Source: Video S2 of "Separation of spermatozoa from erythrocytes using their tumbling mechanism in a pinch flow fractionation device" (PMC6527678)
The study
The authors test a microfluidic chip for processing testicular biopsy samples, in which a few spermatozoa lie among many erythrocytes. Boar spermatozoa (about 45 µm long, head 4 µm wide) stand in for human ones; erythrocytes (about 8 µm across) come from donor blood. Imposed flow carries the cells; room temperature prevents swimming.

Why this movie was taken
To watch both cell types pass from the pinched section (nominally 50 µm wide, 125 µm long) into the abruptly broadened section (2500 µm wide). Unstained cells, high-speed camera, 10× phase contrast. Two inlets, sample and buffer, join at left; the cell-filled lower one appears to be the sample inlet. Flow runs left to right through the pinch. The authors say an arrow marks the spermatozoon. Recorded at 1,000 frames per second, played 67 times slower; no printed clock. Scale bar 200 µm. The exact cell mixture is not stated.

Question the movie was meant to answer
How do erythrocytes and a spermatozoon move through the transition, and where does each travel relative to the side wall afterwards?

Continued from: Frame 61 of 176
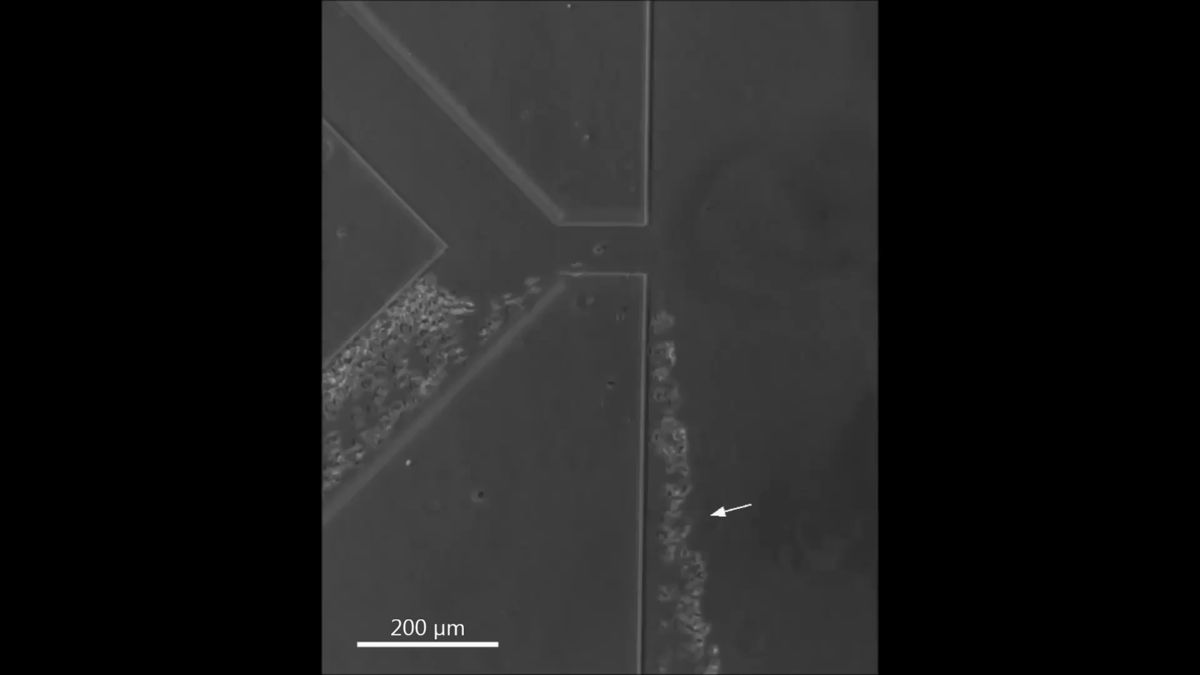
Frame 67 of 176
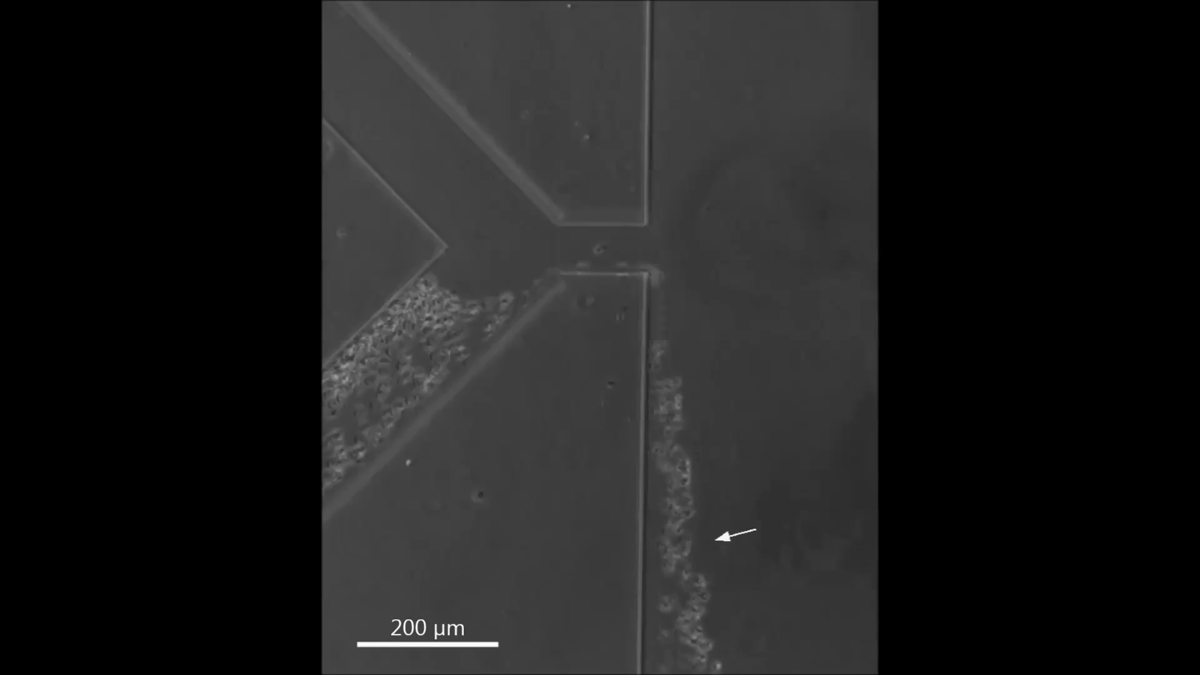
Shear near the side wall is now separating erythrocytes that left the pinch together, because liquid against a wall moves more slowly than liquid farther out. At the tail of the train, one body splits into two. The outer one, about 40 µm from the wall, advances roughly 90 µm in six frames and joins the cells ahead, while the inner one, near 20 µm, covers only about 45 µm. Wall distance therefore affects travel time, and the train's packing combines slowing with faster outer cells overtaking inner ones.

The arrow advances about 35 µm, its tip near 100 µm from the wall, and the burst's outer erythrocytes close on the cluster inside it by roughly 10 µm. A very faint body begins to show just ahead of the tip, around 110–115 µm from the wall, while the erythrocytes alongside end near 70 µm. It is too weak to identify, but it lies where the marked cell should be if it travels outside the band.

The next erythrocytes streak through the pinch along its sample-side wall and the first round the exit corner by frame 67. Behind them the feeding file thins again, continuing the intermittent delivery.

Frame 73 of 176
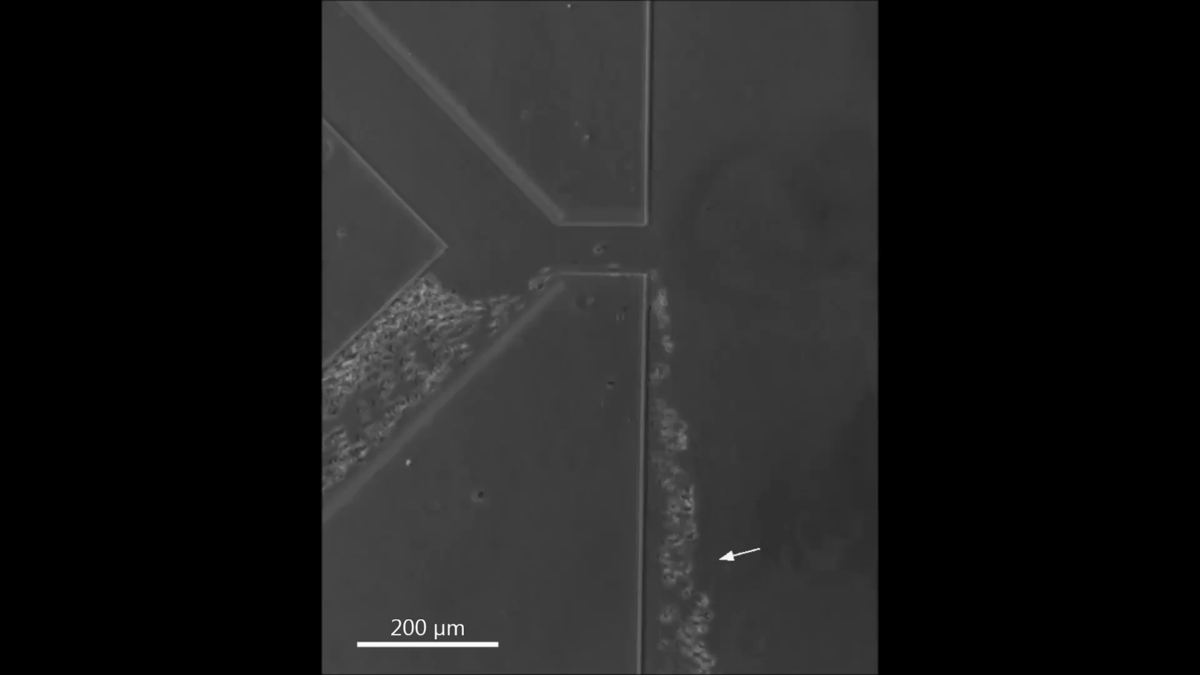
Wall shear is now reshaping whole groups of erythrocytes. The block of cells at the train's tail begins with an almost square rear edge and ends with a slanted one, because its outer cells advance roughly 60 µm in six frames while those nearest the wall manage about 30 µm. The inner straggler, near 20 µm from the wall, also covers only about 25–30 µm. A newly exited erythrocyte farther out, near 35 µm, follows at roughly 30 µm per millisecond and halves the gap to it. This supports the shear explanation; travel time depends on both wall distance and distance past the exit.

The arrow advances about 28 µm, just over 9 µm per millisecond, and erythrocytes behind still gain on the cluster inside it. The faint body ahead of the arrow's tip persists and moves with it, about 115–120 µm from the wall and outside the neighbouring erythrocytes, which strengthens the reading that the marked cell is not in the crowd. No flagellum is visible, so its orientation is unknown.

At the pinch, small packets of erythrocytes keep passing as streaks along the sample-side wall, and another reaches the entrance by frame 73.

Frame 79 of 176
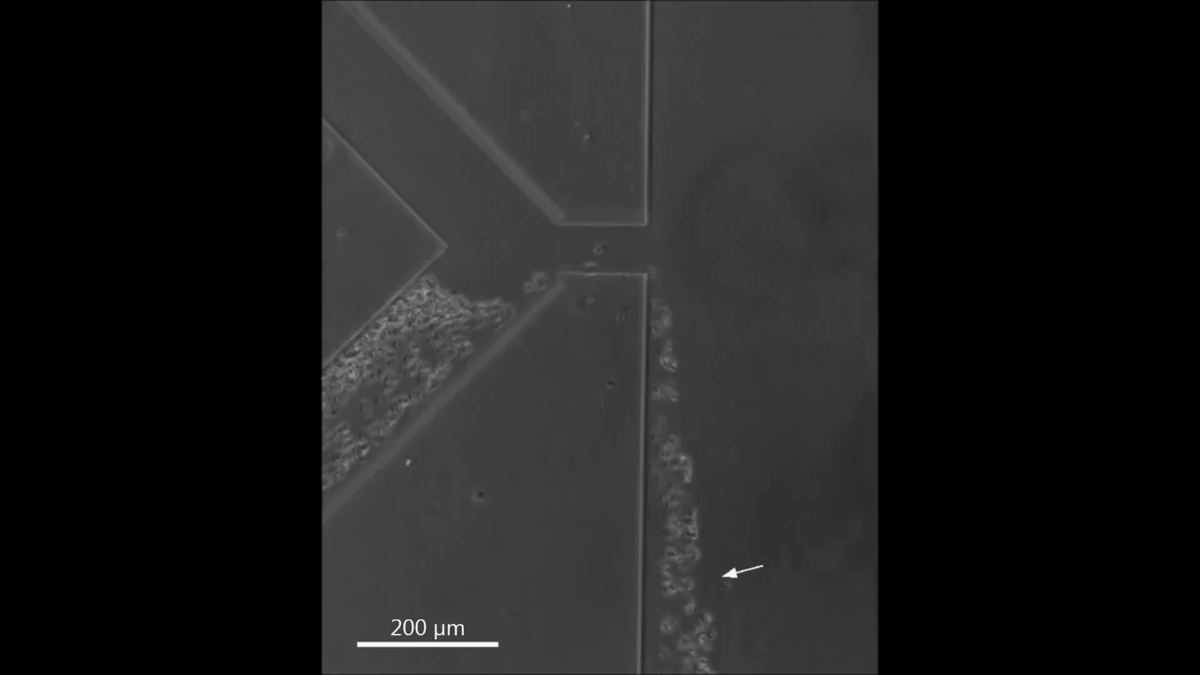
Shear is now letting outer erythrocytes catch inner ones even where few cells crowd them, as the previous note anticipated. The newly exited outer cell advances roughly 65–70 µm in six frames against about 30 µm for the inner straggler, and the two end nearly side by side. Because they barely overlap until then, differing flow speeds explain this better than collisions.

The arrow advances about 25 µm, while erythrocytes in the inner part of the band beside it cover only 15–20 µm, as expected for a cell in faster liquid farther out. The faint body beside the arrow's tip now stands out by eye, roughly 120 µm from the side wall, while the neighbouring band ends near 80 µm. It is about 10 µm across, which suits a spermatozoon head, but no flagellum is resolved and an out-of-focus erythrocyte would look similar.

Erythrocyte packets keep passing along the pinch's sample-side wall, and another detaches from the refilling feed.

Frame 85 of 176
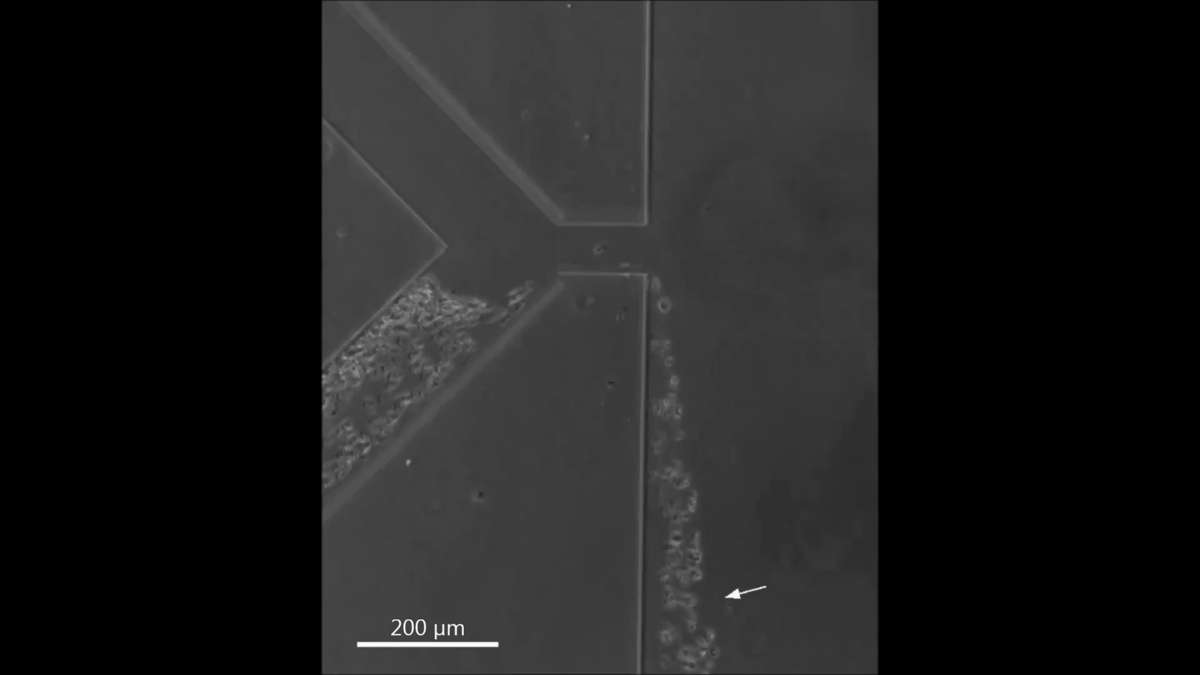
The faint body beside the authors' arrow is being carried on its own streamline outside the erythrocyte band, the clearest sign so far that the marked cell has separated. It advances roughly 33 µm in six frames, near the arrow's 30 µm, and stays about 120 µm from the side wall while the band beside it ends near 80 µm. It is therefore suspended, not stuck. If this is the spermatozoon, its long, probably rotating shape may have held its centre farther from the pinch wall than the erythrocytes' centres. In the authors' companion movie of spermatozoa alone, a cell turns over in the pinch with its flagellum bent toward the wall and its head held off it; such a turn is not resolved here. An out-of-focus erythrocyte remains possible, since no flagellum is resolved.

Of the two erythrocytes that drew level, the outer now leads by about 35 µm, having covered nearly 60 µm against 25, so they did not adhere and shear explains the overtaking. Another packet streaks through the pinch and rounds the exit corner, while the feed stretches out the next.

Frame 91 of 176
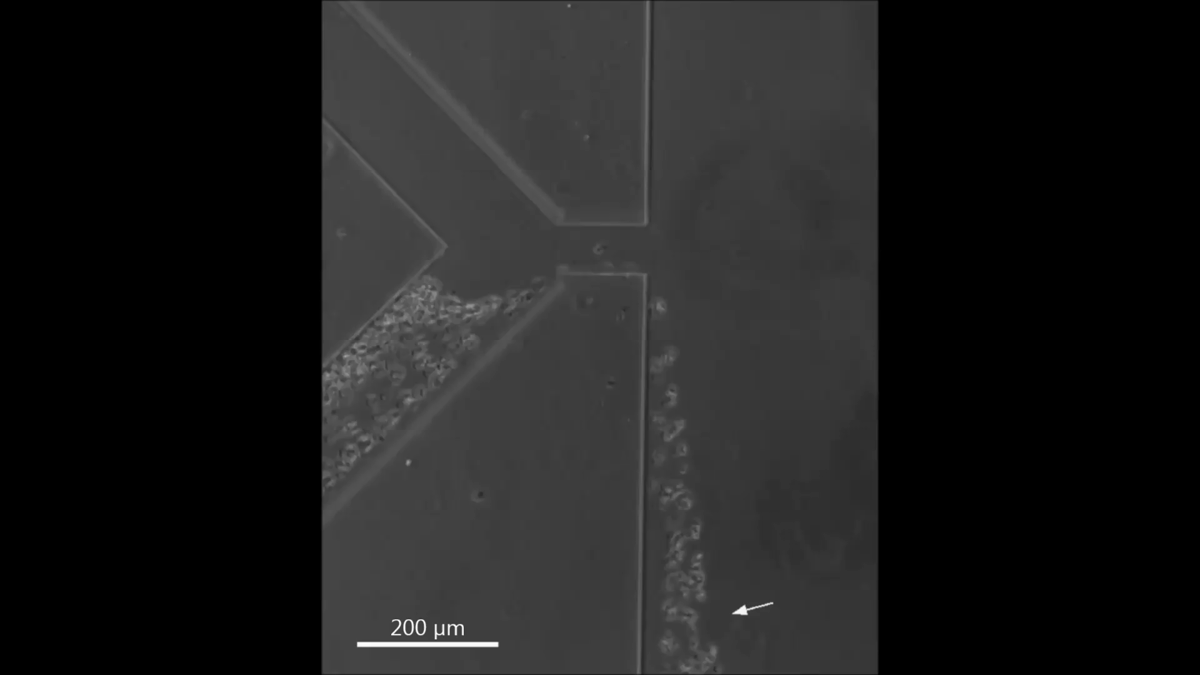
Shear keeps re-sorting erythrocytes by wall distance while the marked cell drifts outward on its separate path. A newly exited erythrocyte, moving from about 25 to 35–40 µm off the side wall, advances roughly 70 µm in six frames; an inner cell near 15 µm covers about 30 µm, so the outer one draws level. This repeats the earlier overtaking, as expected if local flow speed sets each cell's travel time.

The arrow advances about 25 µm and shifts roughly 10 µm outward. The faint body stays with it through frame 89, by then near 130 µm from the wall. It fades at frame 91, where the video's compression refreshes the whole picture, so its loss need not mean defocus or a change of path. The erythrocyte band beside it ends near 85 µm but reaches about 105 µm farther downstream as streamlines spread, so only positions the same distance past the exit are comparable; even those farther cells lie inside the marked cell's distance.

The erythrocytes stretched from the feed now streak along the pinch's sample-side wall, and the file behind them has refilled.

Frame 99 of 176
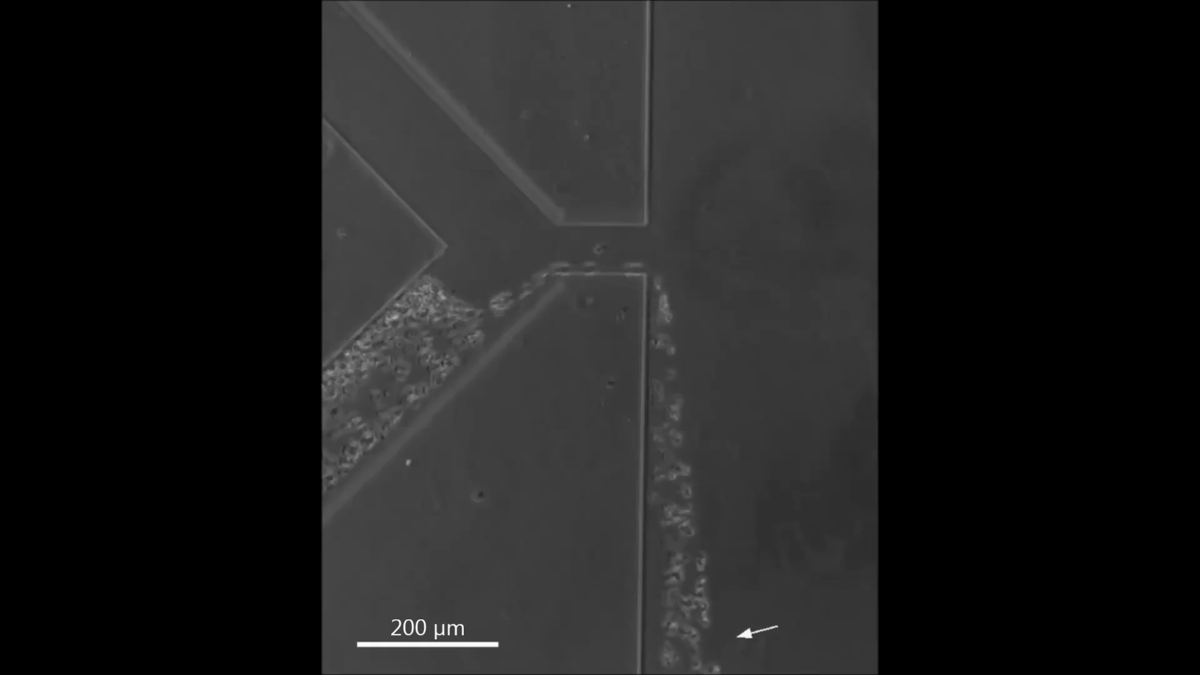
Shear now separates two erythrocytes that began this interval almost side by side. The outer one, drifting from about 35 to 45 µm off the side wall, covers nearly 80 µm in eight frames; its inner partner, near 20 µm, covers about 40 µm. Farther downstream, the outer file likewise gains roughly 10–15 µm on the inner group, so the sliding persists inside the crowded train.

A fresh packet stretches from the feed into streaks and crosses the pinch at about 60 µm per millisecond; by frame 99 a gap separates it from the inlet crowd. Its cells ride roughly 10–15 µm from the sample-side wall, beyond a disc's 4 µm radius, so they are probably not pressed fully against it. A sample layer thicker than one cell, or lift on soft cells, could explain this.

The arrow advances about 34 µm, its tip reaching roughly 135 µm from the side wall, against about 110 µm for the outermost erythrocytes nearby. Only a diffuse trace shows beside the tip, too weak to identify alone, but its place continues the path of the faint body followed earlier.

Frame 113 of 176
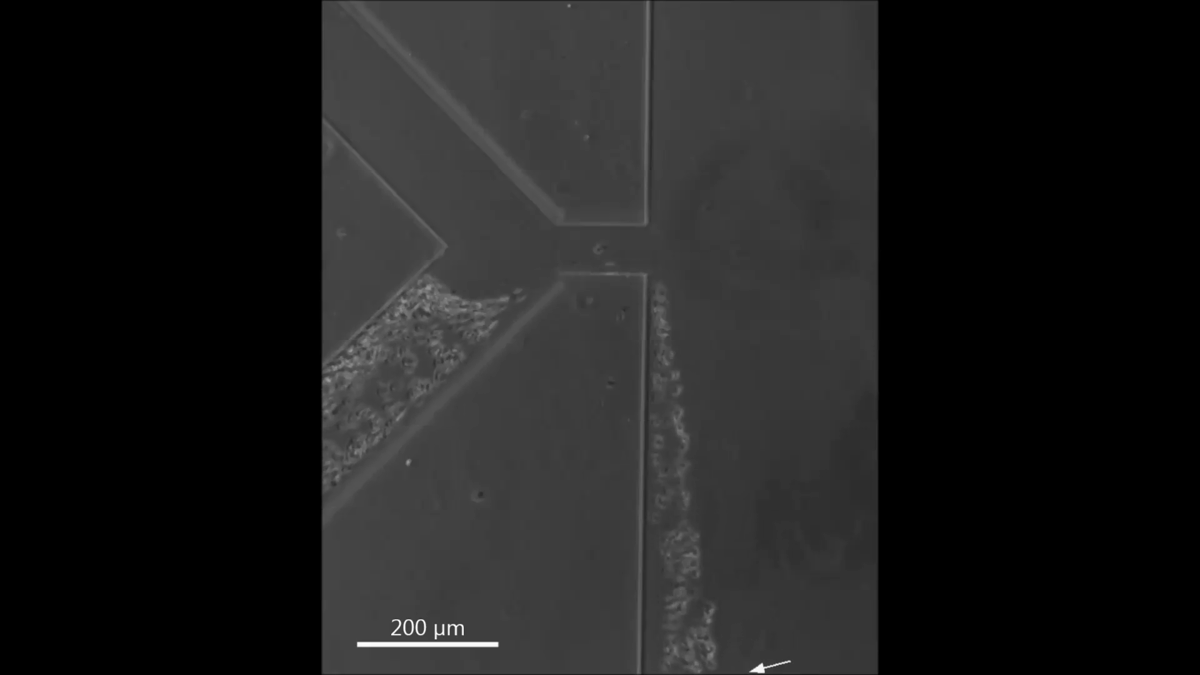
The diverging flow now draws a compact packet of newly exited erythrocytes into a slanted strand, because its cells occupy streamlines at different distances from the side wall. The packet advances roughly 170 µm in fourteen frames, lengthens from about 45 to 70 µm, and its outer cells end near 50–55 µm from the wall. More slowly moving ring-like erythrocytes remain near 20 µm, so two files run side by side with few cells between them. Farther downstream, deceleration still packs erythrocytes into a dense block. Since erythrocytes alone can split into two paths, wall distance by itself cannot identify cell type.

The arrow advances about 50 µm and drifts outward to roughly 150–155 µm from the wall, against about 110 µm for the band's outer edge alongside. It nears the end of the view with no spermatozoon clearly discernible, so here the outer path rests on the authors' mark, which continues the line of the faint body seen earlier.

The pinch empties to one streak, about 15 µm off its sample-side wall, while the inlet crowd stretches a new tapering file toward it.

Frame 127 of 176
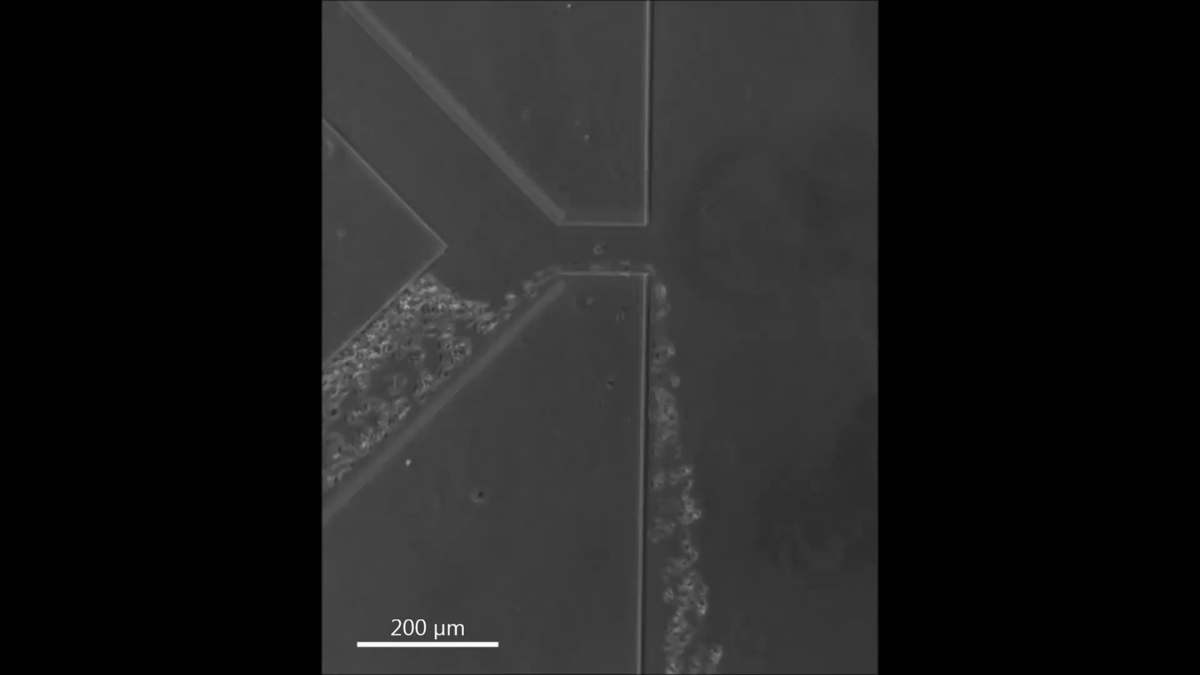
The marked cell's passage is over, and the cells still in view keep to paths nearer the wall than the arrow's. The arrow is gone by frame 115, having last pointed about 155 µm from the side wall near the end of the view. The erythrocytes now there reach only about 105 µm. This fits the spermatozoon having taken an outer streamline, but it was never clearly resolved there, so the separation rests on one marked cell.

Deceleration shortens a newly exited erythrocyte group: its rear advances about 145 µm and its front about 105 µm, so it packs from roughly 125 to 90 µm. Farther along, the outer strand covers about 90 µm and the inner ring-like cells about half that, so wall shear still separates the files.

Upstream, the tapering file enters the pinch by frame 122 as streaks about 10 µm from the sample-side wall, and its tail breaks into separate oval cells, as expected where converging flow accelerates them.

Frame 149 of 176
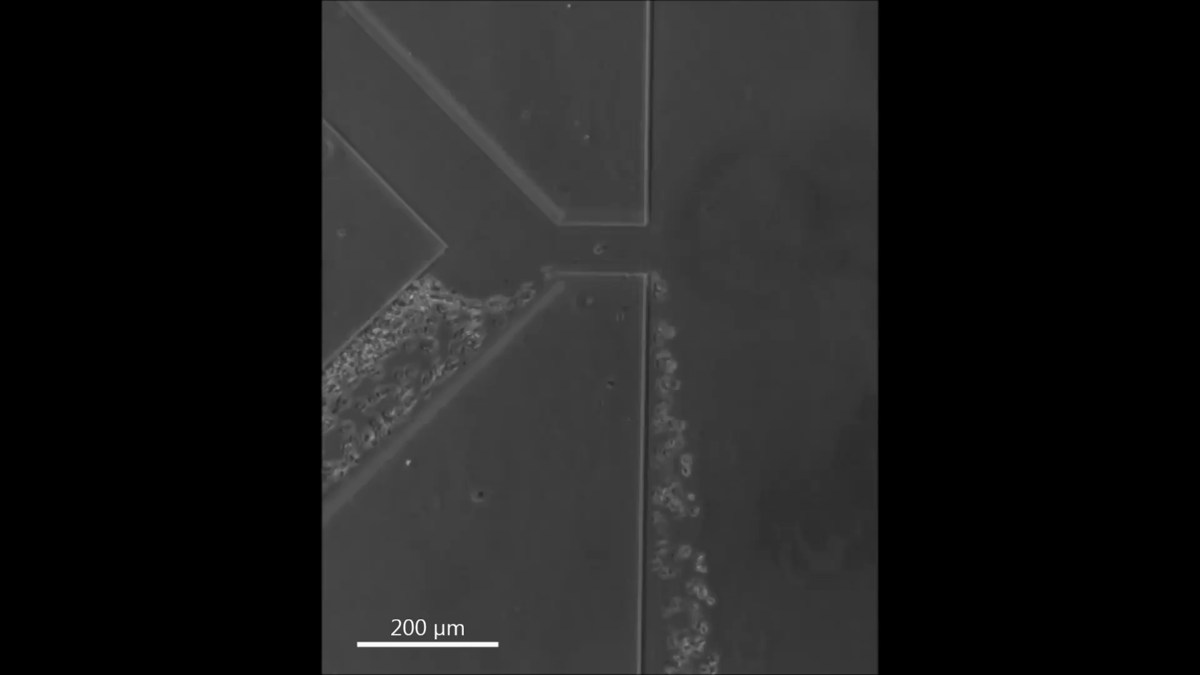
Erythrocytes keep being sorted by streamline rather than by collision. A pair of touching, ring-like erythrocytes, probably biconcave discs seen face-on, travels about 105 µm between frames 138 and 149 and drifts from roughly 47 to 58 µm off the side wall. An inner group near 40 µm covers only about half that distance. The pair stays together, perhaps lightly adherent or simply sharing a streamline, and closes by 10–15 µm on a small body ahead as the flow slows.

The train just past the exit is now sparser, yet its outer edge at matched distances is unchanged, for example about 80 µm from the wall partway down. This further weakens my suggestion that crowding widens the band. At the end of view erythrocytes still reach only about 105 µm, and no cell follows the arrow's earlier path near 155 µm.

Upstream, a packet stretches from the inlet around frame 138 and reaches the pinch by frame 143. By frame 149 the pinch is nearly empty again, so delivery remains intermittent.

